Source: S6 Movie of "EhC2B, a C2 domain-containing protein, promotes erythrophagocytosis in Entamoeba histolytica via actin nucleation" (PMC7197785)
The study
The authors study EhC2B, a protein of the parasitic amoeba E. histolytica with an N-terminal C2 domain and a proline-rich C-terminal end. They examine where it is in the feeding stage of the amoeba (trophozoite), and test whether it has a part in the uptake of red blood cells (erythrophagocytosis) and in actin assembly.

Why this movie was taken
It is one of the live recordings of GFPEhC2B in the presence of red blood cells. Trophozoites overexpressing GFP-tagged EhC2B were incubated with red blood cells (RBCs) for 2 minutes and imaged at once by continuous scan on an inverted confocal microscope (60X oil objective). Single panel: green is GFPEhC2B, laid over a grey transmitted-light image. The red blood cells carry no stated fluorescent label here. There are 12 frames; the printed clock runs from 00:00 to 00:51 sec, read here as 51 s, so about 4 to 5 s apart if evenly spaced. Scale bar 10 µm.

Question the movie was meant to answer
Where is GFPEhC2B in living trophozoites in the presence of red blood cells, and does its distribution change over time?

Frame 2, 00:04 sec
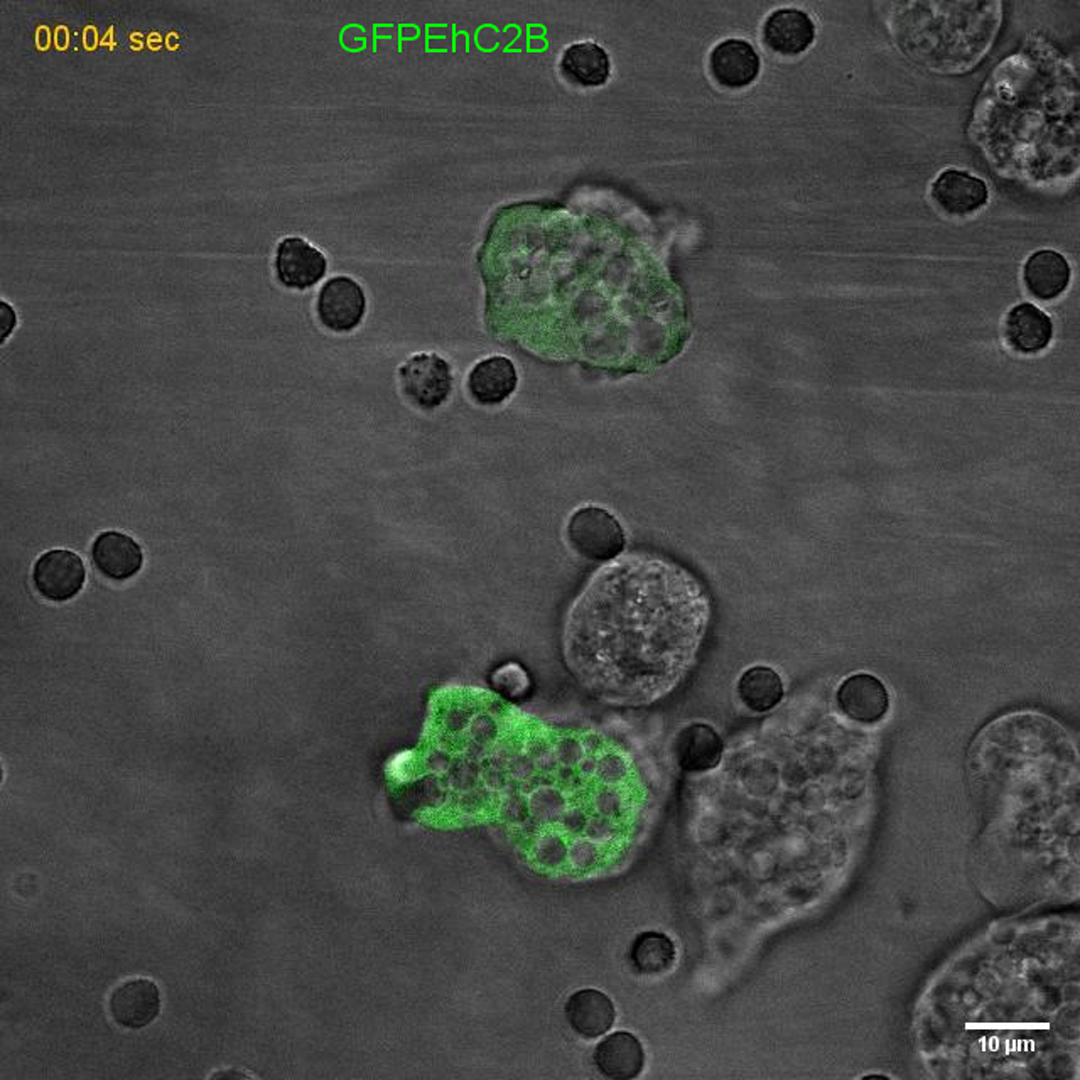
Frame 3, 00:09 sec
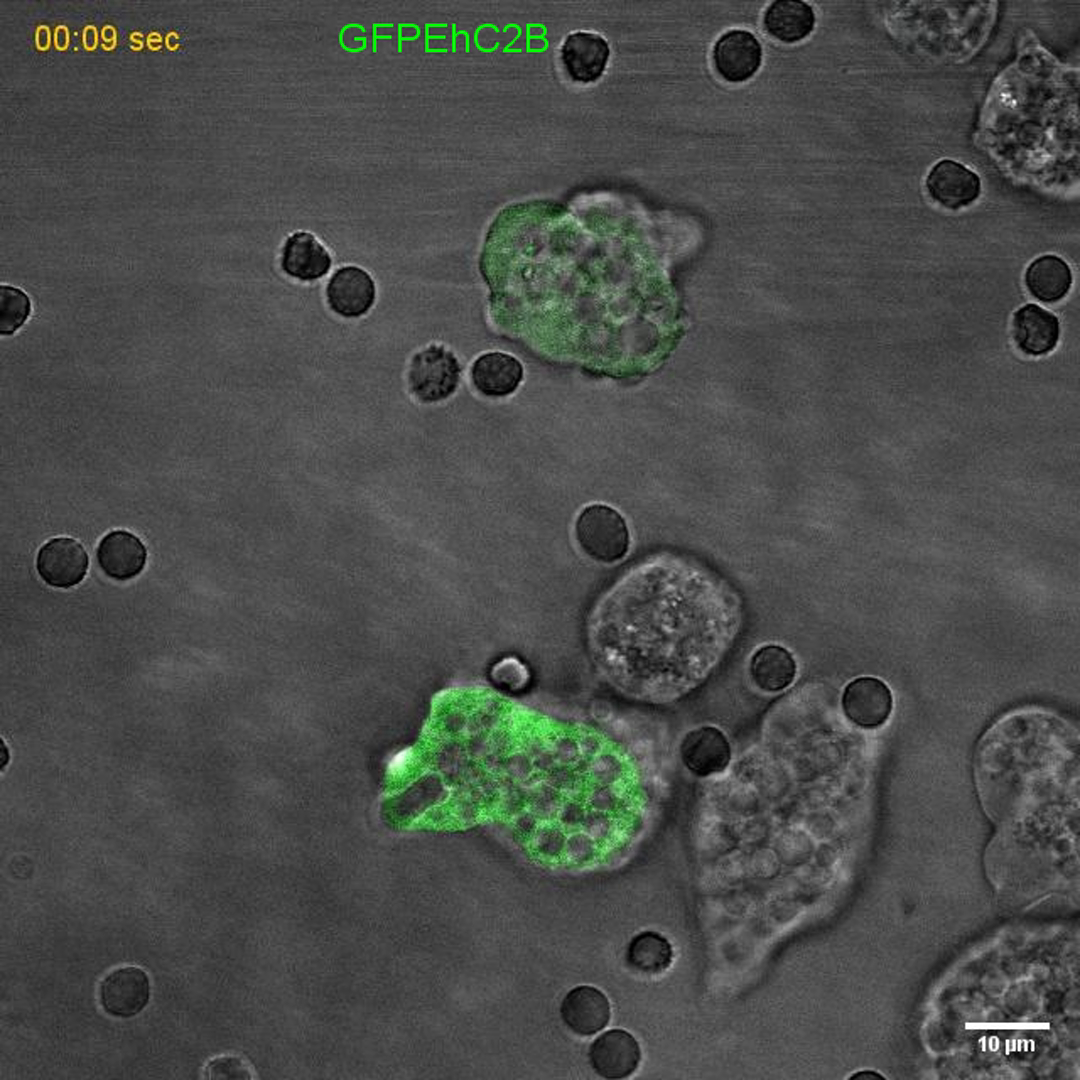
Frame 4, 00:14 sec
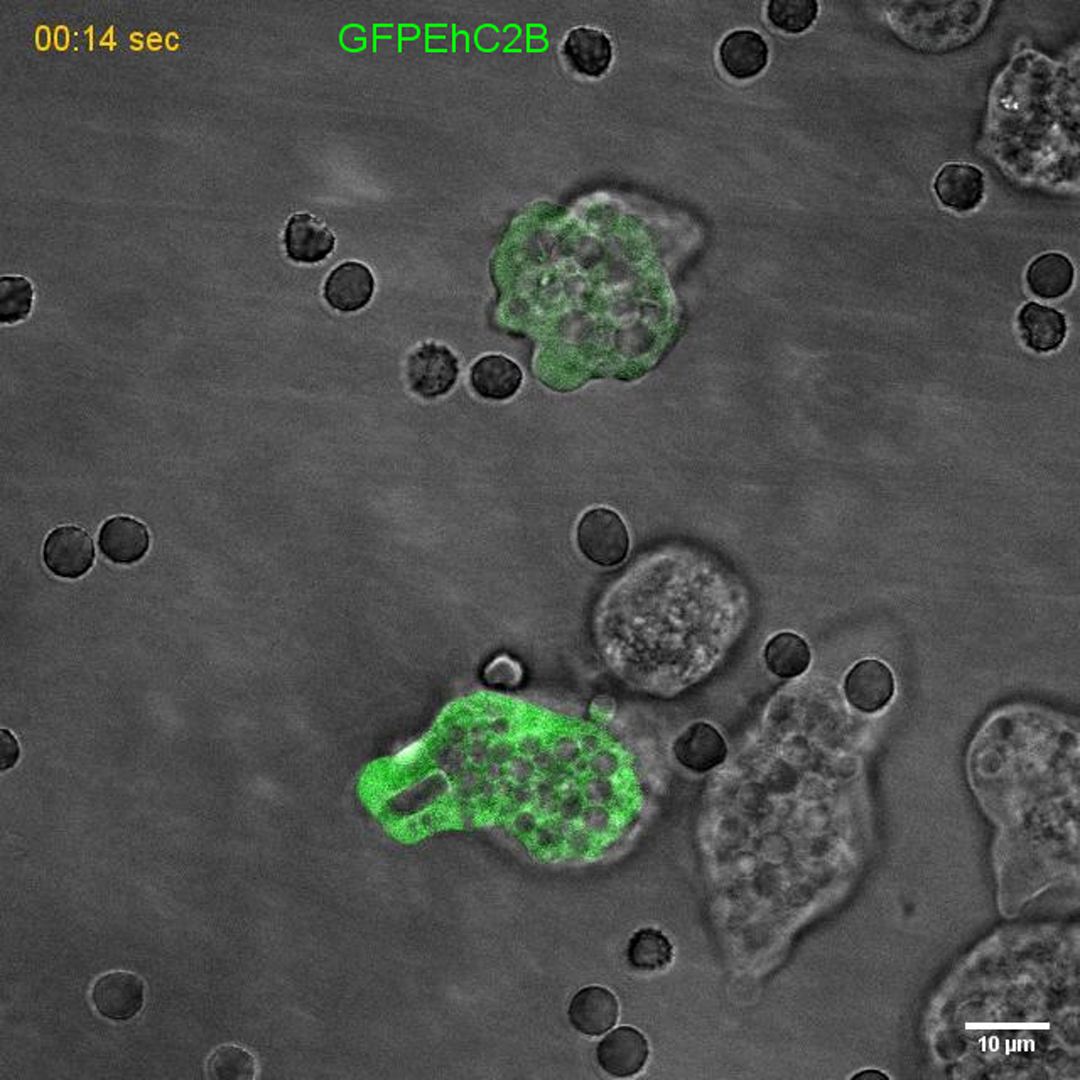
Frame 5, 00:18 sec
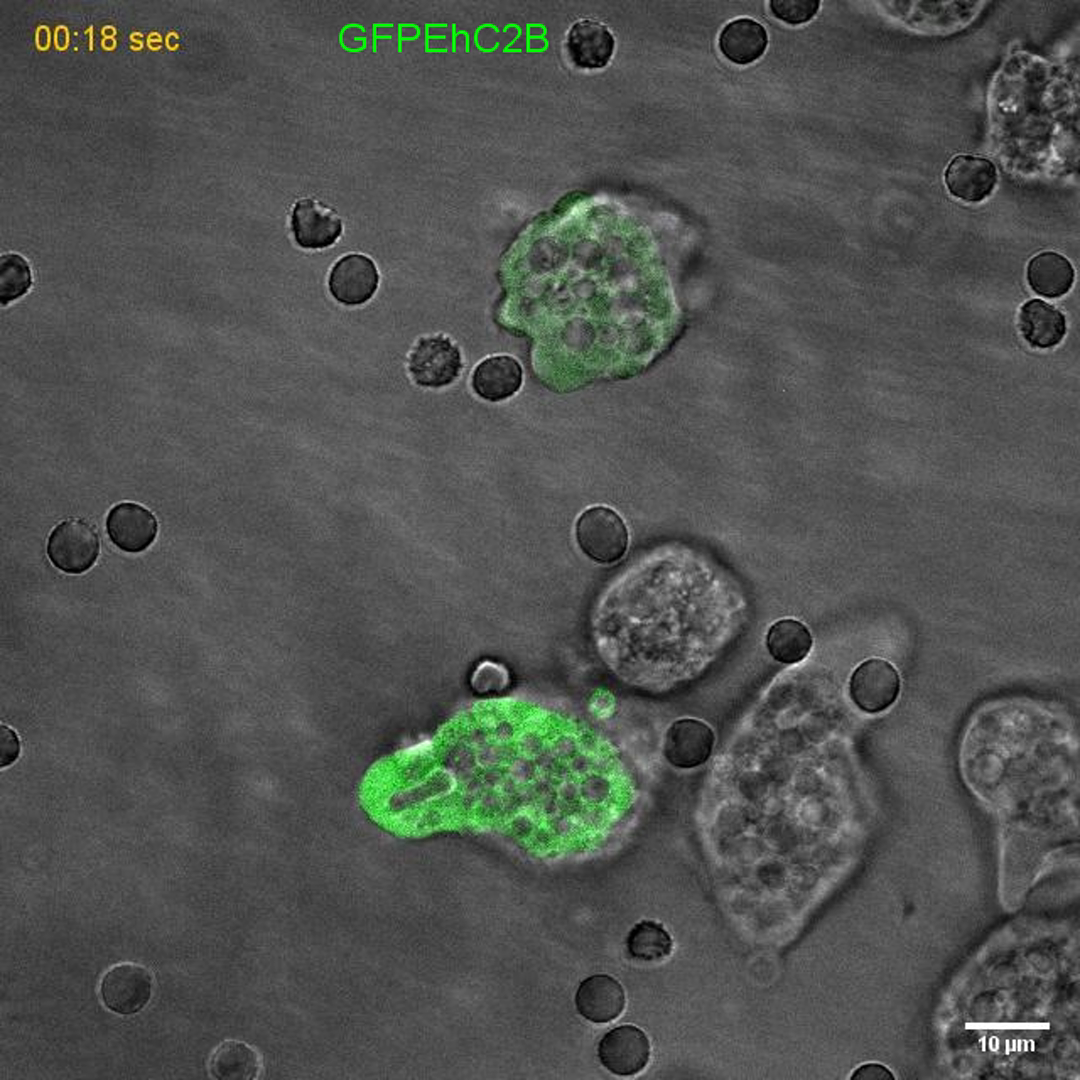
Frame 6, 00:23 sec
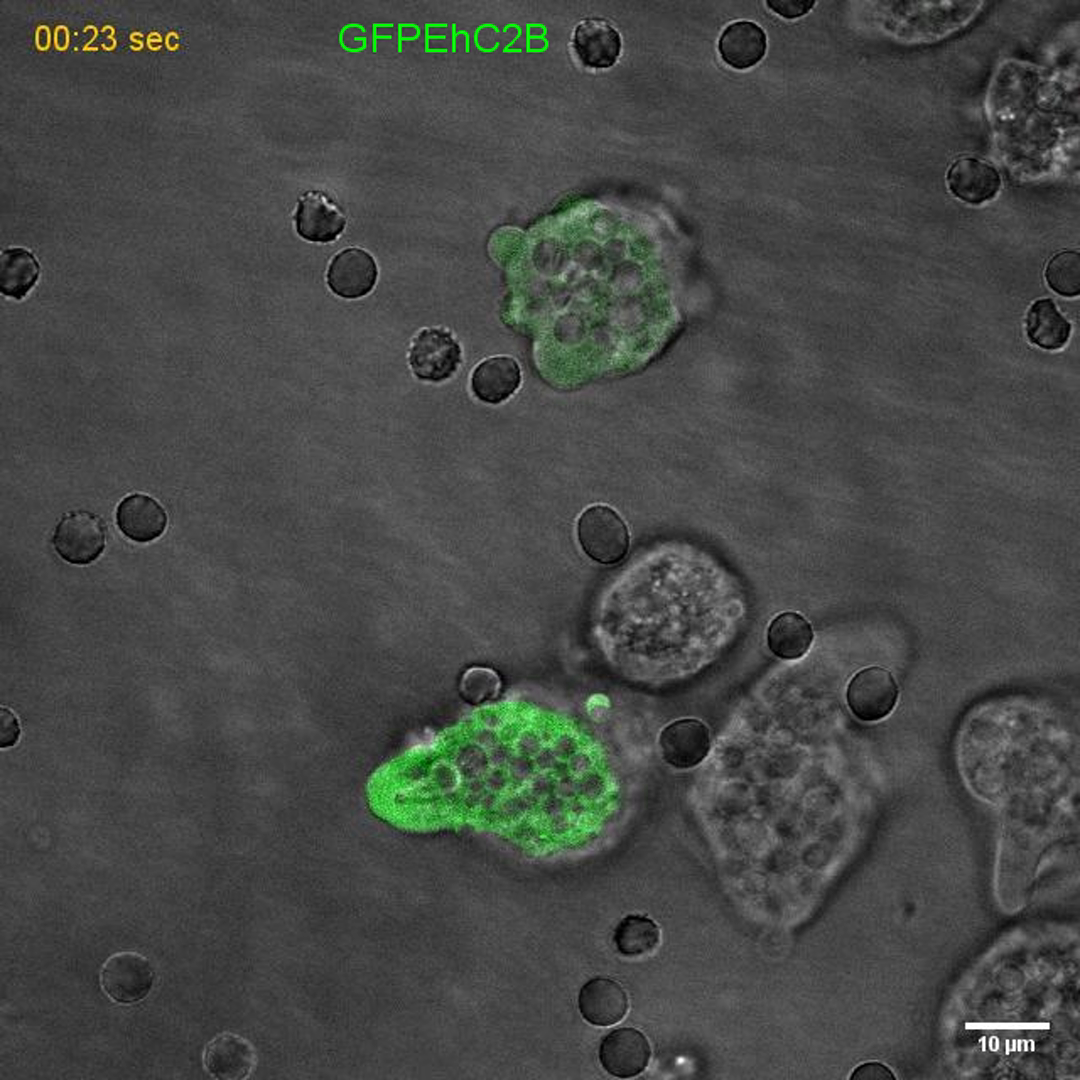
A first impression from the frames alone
A front pocket is enclosed, narrows from its outer end to a slit and leaves a round vesicle within about 25 s, with no clear GFPEhC2B coat. Seen: a dark space opens between two cell edges at 4 s, is ringed by labelled cytoplasm at 9 s and lies deeper at 14 s. It thins to a slit at 18-23 s, leaving a pale-rimmed round vesicle about 3.5 µm wide. Its interior starts as dark as free red cells and then pales. Known: this amoeba can nibble pieces of host cells through long, thin tunnels. Inference: a deformed red cell rounding up, a nibbled piece, or a macropinocytic or trapped cleft whose fluid drains. If it is uptake, closure runs outer end first without visible GFPEhC2B enrichment. Contents, sealing and the part played by a plane shift are open.

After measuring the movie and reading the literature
Amoeba's feeding pocket closes and shrinks inward
In one feeding amoeba a dark pocket, probably holding a red cell or part of one, is closed over at the front and within about 20 seconds thins from its outer end to one small round vesicle, with no bright coat of the tagged protein on it although the lobe that closes it is rich in that protein.

What could not be tested comes first. S6 has one plane, no cargo or fluid label and a frame every 4-5 s, so the contents of the pocket, its sealing and the cause of its narrowing stay open.

The event itself is real, once, in one cell. At 4 s a dark space lies open between two labelled arms; at 9 s it is closed in; at 14 s it is a rod inside a larger lobe; at 18-23 s it thins from the outer end; at 28 s a round vesicle is left. Hand-outlined area falls from about 17 to 6 square micrometres. The inside starts as dark as free red cells and pales. The scan jump in frame 1 lies elsewhere.

On the label the first reader is half right. The pocket wall carries no visible coat. The lobe that closes it, though, rises from equal to about 1.5 times the body signal, part of which may be vacuoles kept out.

Two other movies hold one counterpart each. In S3 two bright arms meet, tip over body reaching 1.9, and the long pocket then shrinks from its outer end to a small round vacuole over about a minute, uncoated; its cargo is not visible. In S4 a red cell sits half in a tunnel, a lobe sweeps over it, an elongated vacuole stays inside and a dark bead 1.6-1.9 micrometres wide stays outside. That looks like a red cell pinched in two. Against a full match, the S4 vacuole barely loses area over most of frames 24-48, and its grey does not identify the contents. S1, S2 and S5, seen as sampled frames, add none.

I therefore take S6 as ordinary cup uptake of red-cell material, whole or partial being nearly even. A drained fluid pocket is less likely but not excluded.

The paper already reports the main protein pattern: EhC2B at the tips until closure, absent from the phagosome, citing S4 and S6; Fig 3K shows the S3 cup closing and Fig 6 draws it. The later narrowing and the splitting in S4 were not found there. The nearest paper opened describes labelled tunnels and unlabelled trogosomes with nucleated prey. What remains new is small: the narrowing after closure (S6 and S3, one event each) and one apparent bite of a red cell (S4). Labelled red cells with fast z-stacks would decide it.

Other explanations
1. Whole red cell taken up edge-on, then tilted or partly out of plane (about 35%, a variant of the best reading). For: first outline fits an edge-on disc. Against: a rounded whole red cell (textbook volume about 90 fL) should exceed 5 um, and the vesicle is about 3 um; a single plane cannot exclude an off-centre cut.
2. Macropinosome or trapped medium that drains (about 15%). For: interior pales, area falls about 64% from frame 3 to 7; S3 narrows too with no visible cargo. Against: S6 starts at red-cell grey.
3. Fold between lobes that never seals (about 7%). For: one plane; cleft at the front in frame 8. Against: a rimmed vesicle persists inside in frames 6-8.
4. Existing vacuole crossing the plane (about 3%). Against: open to the outside in frame 2.
5. Splice, drift or scan artefact (under 2%): the jump lies elsewhere.

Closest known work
Nearest: PMC5524646 (passages opened). GFP-EhAGCK1 marks the narrow tunnels of CHO-cell trogocytosis and leaves new trogosomes. Same: tunnel, then unlabelled vesicle. Differs: CHO and Caco-2 prey, and a labelled tunnel membrane. Left as new: the sequence with a probable red cell, the narrowing after closure, and one apparent pinching of a red cell (S4).
PMC3531509 (passages opened): GFP-EhCaBP3 through red-cell cup, closure and phagosome in about 3 min; it stays on the phagosome; no splitting seen in the passages.
PMC8616307 (passages opened): review; cites soil amoebae (Naegleria, Hartmannella-Acanthamoeba) that took red cells in only halfway.
PMC7409237 (passages opened): cites FP4 at the neck of the closing trogocytic cup.
PMC4066688 (passages opened): video of red-cell uptake in two Entamoeba species; words for suction, elongation or fragments gave no match.
PMC12716991 (not opened; abstract): low target tension favours macrophage trogocytosis.
From memory only, untested: older work on suction-like red-cell uptake by Entamoeba.

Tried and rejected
Automatic pocket outlines leaked and were replaced by hand outlines. Automatic vacuole sizes found only four small objects and are not used. Region-wise drift disagrees between regions; only the frame 1 jump is used. S4 areas before frame 22 include space outside the cell. Reading the S4 contents by grey failed, as red cells and surroundings hardly differ. A fixed-line profile in S4 missed the moving tunnel and is not used. The idea that the pocket closes without GFPEhC2B enrichment was rejected. Whether the refractile ball beside the S6 pocket, or the crescent outside in frames 10-12, is part of the same red cell could not be decided. No repeated frames were found in S4.

